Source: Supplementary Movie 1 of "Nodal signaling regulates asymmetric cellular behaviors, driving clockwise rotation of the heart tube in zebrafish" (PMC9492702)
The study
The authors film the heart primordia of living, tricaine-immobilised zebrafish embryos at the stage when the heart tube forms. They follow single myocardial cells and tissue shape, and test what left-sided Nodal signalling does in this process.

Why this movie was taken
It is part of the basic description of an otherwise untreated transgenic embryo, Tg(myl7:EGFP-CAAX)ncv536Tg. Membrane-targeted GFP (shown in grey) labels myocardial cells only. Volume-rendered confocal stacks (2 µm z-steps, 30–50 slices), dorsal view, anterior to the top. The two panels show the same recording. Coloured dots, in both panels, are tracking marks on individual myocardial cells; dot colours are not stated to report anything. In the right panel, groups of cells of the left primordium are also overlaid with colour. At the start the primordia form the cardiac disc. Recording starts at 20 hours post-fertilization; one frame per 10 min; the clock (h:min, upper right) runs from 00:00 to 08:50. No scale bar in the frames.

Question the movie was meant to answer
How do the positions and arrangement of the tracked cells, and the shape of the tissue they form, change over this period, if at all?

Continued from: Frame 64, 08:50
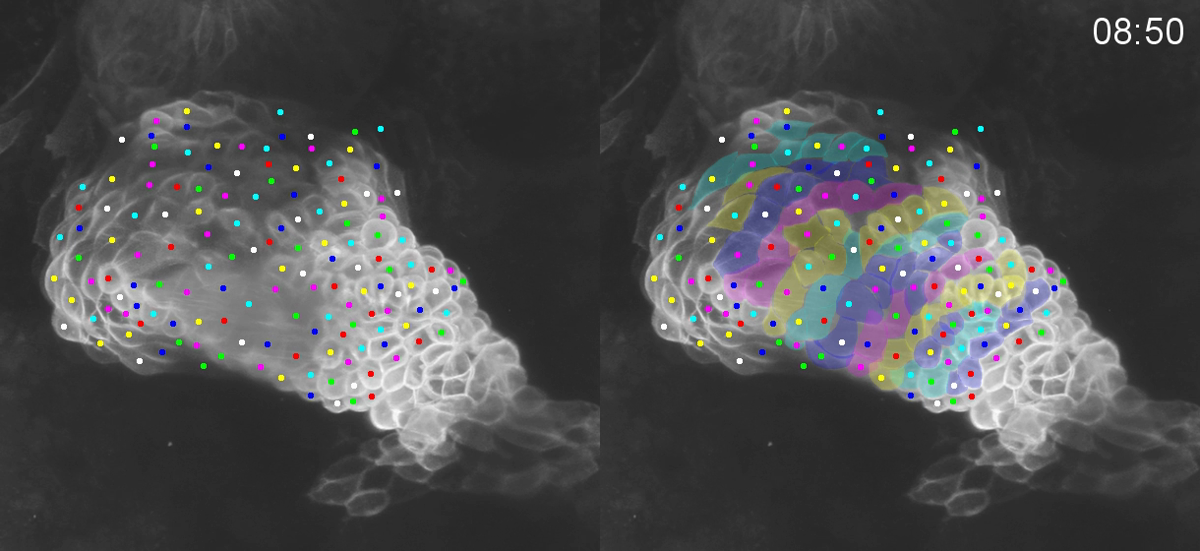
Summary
The myocardium remodels as a cohesive epithelium, turning a flat disc into a cone-shaped heart tube rudiment by convergence and extension. At 00:00 the joined primordia ring a central opening, the future lumen, which narrows to a slit by 02:00 and is hidden by about 02:20. In these first two hours the left sheet contracts around its circumference without lengthening. Right-margin cells move inward while posterior cells sweep left and left-edge cells climb anteriorly, a clockwise but non-rigid turn. The turn averages about 45 degrees over the movie, half of it between 02:00 and 04:10; other work reports 30–36 (PMC8230053). The lumen region tilts right and posteriorly, followed by inner left cells. Most right-posterior tracks end by 03:10, probably because that side rolls underneath, as known from other work.

From about 03:30 a bulge of myocardium, probably the arterial end, emerges on the right-posterior side. The left sheet lengthens from margin to bulge mainly between 02:00 and 06:10; a jump at 04:20 coincides with an acquisition reset. Elongation has nearly ended by 07:20, and movement continues mainly around the broad left end, probably venous. Forces and Nodal's contribution remain untested here.

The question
The movie answers this clearly for the dorsal, left-primordium cells, and partly for the whole heart. The cells change position strongly while keeping their broad order. At 00:00 their groups are long arcs nested from margin to lumen; at 08:50 they are shorter, oblique bands stacked from the left end to the arterial end. In projection the left tissue becomes roughly 1.9 times longer along the margin-to-lumen direction and about a fifth shorter around the circumference. Cell reshaping contributes, and so does neighbour exchange: at least a fifth of neighbouring pairs at 01:00 are no longer neighbours at the end. Their exact shares are not settled. Frames 03:10, 04:10 and 06:10 show disc becoming cone. Nearly all left marks but only about a quarter of right ones last to the end, so the underside is unresolved, and recentring prevents measurement of leftward displacement.

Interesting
1. Near the left-posterior rim, an outer cell nearly overlaps an inner neighbour at 08:30, then moves on by 08:50. This suggests that the venous wall is rolling under, with moderate confidence; intercalation could look similar. Optical cross-sections with mosaic labelling would show whether the cells lie at different depths.

2. A thinly outlined, connected patch of cells lies beyond the arterial bulge from 06:10, and its labelled area grows by about three quarters by 08:30. Late-differentiating cells joining the arterial end would fit, since other work finds a sheath of such progenitors there (PMC5962599). Existing myocardium exposed by tilting, or non-cardiac cells with reporter activity, remain possible, so confidence is low to moderate. Photoconverting the patch and following it to later heart stages would test this.

3. Circumferential shortening of the left sheet begins in the first hour, but lengthening from margin to lumen starts only around 02:00, as the disc tilts. Convergence may therefore first compact the sheet and then be turned into extension, or the late lengthening may partly be a sloping wall coming into view. Confidence is moderate. Measuring cell areas and junction lengths in three dimensions, with and without actomyosin inhibition, would separate these.

